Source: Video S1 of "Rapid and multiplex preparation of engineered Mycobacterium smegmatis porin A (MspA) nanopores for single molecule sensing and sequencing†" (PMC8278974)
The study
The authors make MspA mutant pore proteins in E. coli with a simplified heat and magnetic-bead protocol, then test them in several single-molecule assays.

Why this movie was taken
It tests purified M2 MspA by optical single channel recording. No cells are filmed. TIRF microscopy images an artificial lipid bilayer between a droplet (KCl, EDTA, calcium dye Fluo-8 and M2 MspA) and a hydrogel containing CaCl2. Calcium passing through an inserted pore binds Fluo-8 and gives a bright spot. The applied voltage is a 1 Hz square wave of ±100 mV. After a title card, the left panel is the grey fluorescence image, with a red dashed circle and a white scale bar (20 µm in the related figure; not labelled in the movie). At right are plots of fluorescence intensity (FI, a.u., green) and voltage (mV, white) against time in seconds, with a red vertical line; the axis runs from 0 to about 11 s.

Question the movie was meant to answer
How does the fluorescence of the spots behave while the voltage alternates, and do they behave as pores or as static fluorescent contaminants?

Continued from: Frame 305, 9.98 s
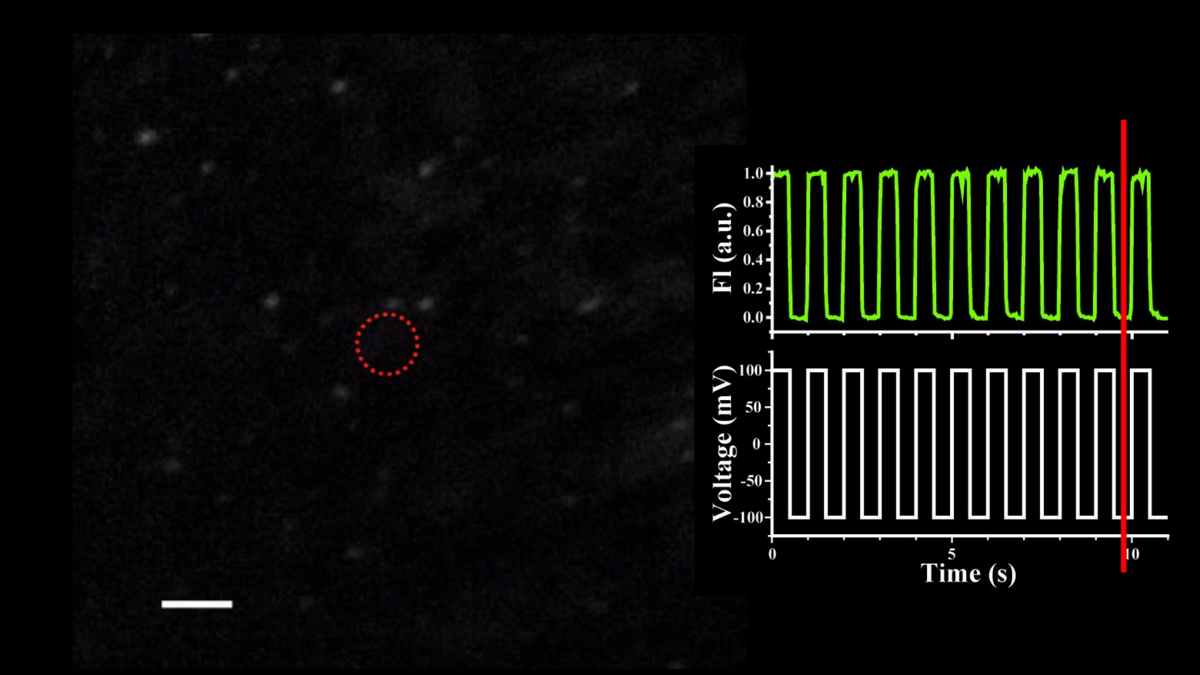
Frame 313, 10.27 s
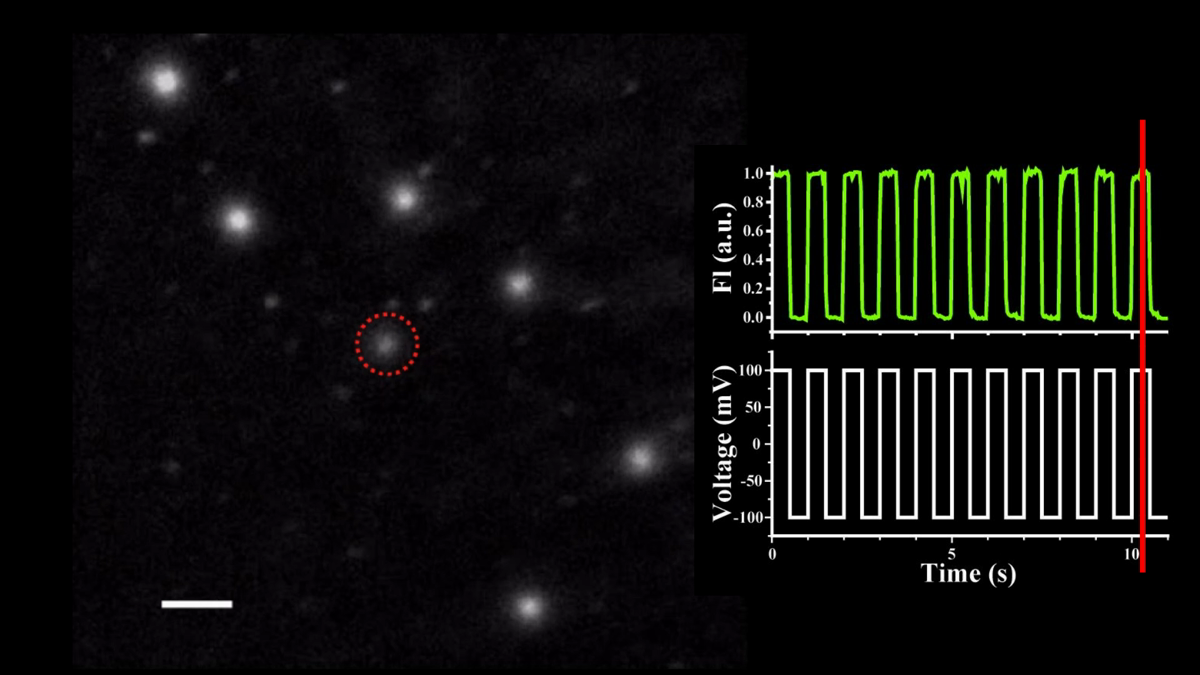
The M2 MspA sites pass no detectable calcium for the rest of the negative phase, then all seven resume together between one frame and the next for the eleventh and last plotted round. Onset trails the plotted step by roughly 0.2 s; since all seven share the delay, loose alignment explains it better than slow pore opening. The upper-right and fluctuating sites, reduced last time, return brighter, so their loss of calcium flux was reversible. The faint contaminants ignore the step.

The circled pore weakens again. It fails to reach the level it had held since the seventh round, and falls within a frame to about 60% of that, less than half of its original glow, while the other six hold or brighten under the same field. A second downward step at one site points to partial gating, a block or loss of one of several overlapping pores, not bleaching or a shared change in drive. A small dip in the plotted trace near 10.3 s may be the same event, but the site's fall is much deeper, and the trace never showed the earlier step. The trace therefore does not faithfully follow the brightness seen in the circle.

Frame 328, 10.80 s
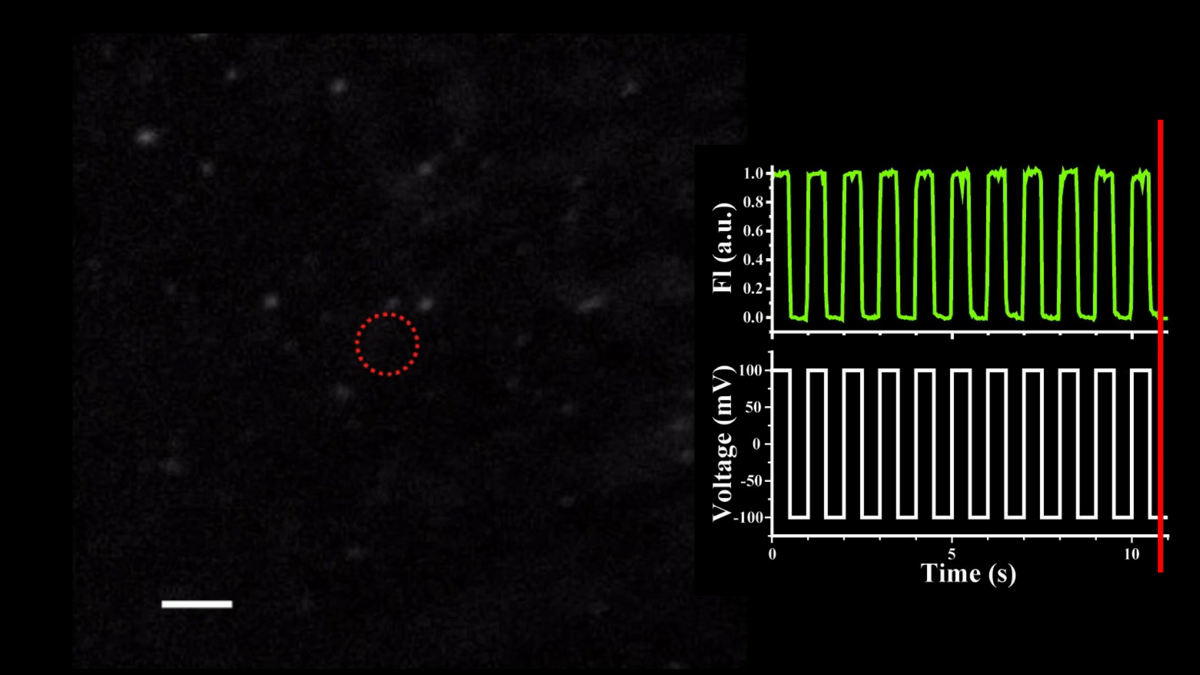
The circled M2 MspA pore stays at its low level through almost all of the positive phase, then regains most of the lost flux in the last lit frame, just before all seven sites shut down together. This return to about its seventh-to-tenth-round level happens without a voltage reversal, as expected for partial gating or a transient block, but it is seen in one frame only. Meanwhile the upper-right and right-edge sites each lose about a quarter of their glow. Opposite changes under one field and illumination again point to individual pores.

The seven sites are still lit just after the plotted reversal and dark one frame later, a lag like that at onset, so loose alignment remains likelier than slow closing. Haze above the circle again fades after the switch, as leftover calcium-bound Fluo-8 should.

Across eleven rounds the same places follow the voltage while the faint contaminants ignore it and slowly dim, by about 17-29%. The upper-right and lowest sites still reach about their original brightness, as expected if fresh dye keeps reaching a pore while a stuck fluorophore bleaches. This supports inserted, calcium-conducting pores, although fluorescence alone cannot show whether they close at −100 mV or stay open with calcium entry opposed.

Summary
In this cell-free system, inserted M2 MspA pores connect a calcium-rich hydrogel to a droplet containing Fluo-8. Positive voltage apparently drives calcium through them, so calcium-bound Fluo-8 glows near each pore; negative voltage opposes entry, and diffusion and EDTA probably clear the signal. The protein itself is unlabelled.

After the title card, the bilayer showed only faint spots and a weak haze (1.82 s). Seven sites lit together around 2.3 s, went dark and returned at about the same places by 3.1 s. Eleven bright phases followed until about 10.6 s. They recur roughly every 0.8 s of movie time, against 1 s on the plot, so playback is somewhat faster than the recording. Switching usually took about 0.1 s or less. Static spots dimmed by about 17-29%, as bleaching would cause, while some pore sites still reached their original brightness, probably because fresh dye keeps arriving. Individual sites also weakened under steady positive voltage. The circled one stepped down by about a quarter at the end of the sixth round, stayed there, then fell below half its original glow in the eleventh and partly recovered in its last lit frame. All seven were dark at 10.80 s.

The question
The movie clearly answers how the spots behave: seven bright sites follow the voltage, lit in positive phases (3.14 and 8.13 s) and dark in negative ones (5.92 and 10.80 s). No other voltage-following site is apparent; faint spots persist in both phases, as static contaminants would. The kymograph shows all eleven cycles at the site left of the fluctuating one. The plotted trace also shows eleven, but it keeps a full plateau after the circled site has dimmed, so it is either rescaled or not this site's raw brightness. Small, inconsistent offsets from the plotted steps look like loose alignment.

This strongly supports calcium-conducting pores. For another pore recorded this way, fluorescence varied linearly with voltage (PMC10086847), so dark phases need no closure. Identity is only partly answered: no pore-free membrane or simultaneous current is shown, so fluorescence cannot prove that each site is one M2 MspA, or whether pores close at −100 mV.

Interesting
1. All seven sites lose part of their glow at some time while others stay bright (fluctuating site, second and fifth rounds; kymographed site, fourth to sixth; right-edge site, third and eighth). Some losses last one frame, others persist across negative phases, as in the circle from about 6.5 s. I am fairly confident this is local, but unsure whether it is gating, block or overlapping pores; MspA recordings elsewhere do report clogging and spontaneous gating (PMC8185011). The brightest sites reach the display ceiling, so their small dips may be hidden. Simultaneous current recording on single-pore membranes, varying voltage and dye or EDTA concentration, would help.

2. Haze at the fluctuating site outlasts the glow elsewhere and fades through each dark phase. It starts stronger when that pore ended the phase at full brightness (after rounds one, three and four) than when it ended reduced. Trapped calcium-bound dye is therefore likelier than a constant leak or a contaminant; confidence is moderate. Longer negative phases, faster imaging and more EDTA could separate them.

3. The sites hardly move. Between 3.14 and 8.13 s six shift by under about 0.5 µm and the lowest by about 1.2 µm, taking the scale bar as 20 µm. Freely diffusing pores in fluid bilayers would probably wander farther. In similar bilayers, inserted perfringolysin complexes slow down, perhaps trapped on the underlying agarose (PMC10086847), so hydrogel contact may hold these too. Confidence is low, because broad glows locate pores poorly. Tracking labelled pores and lipids over different hydrogels would test this.

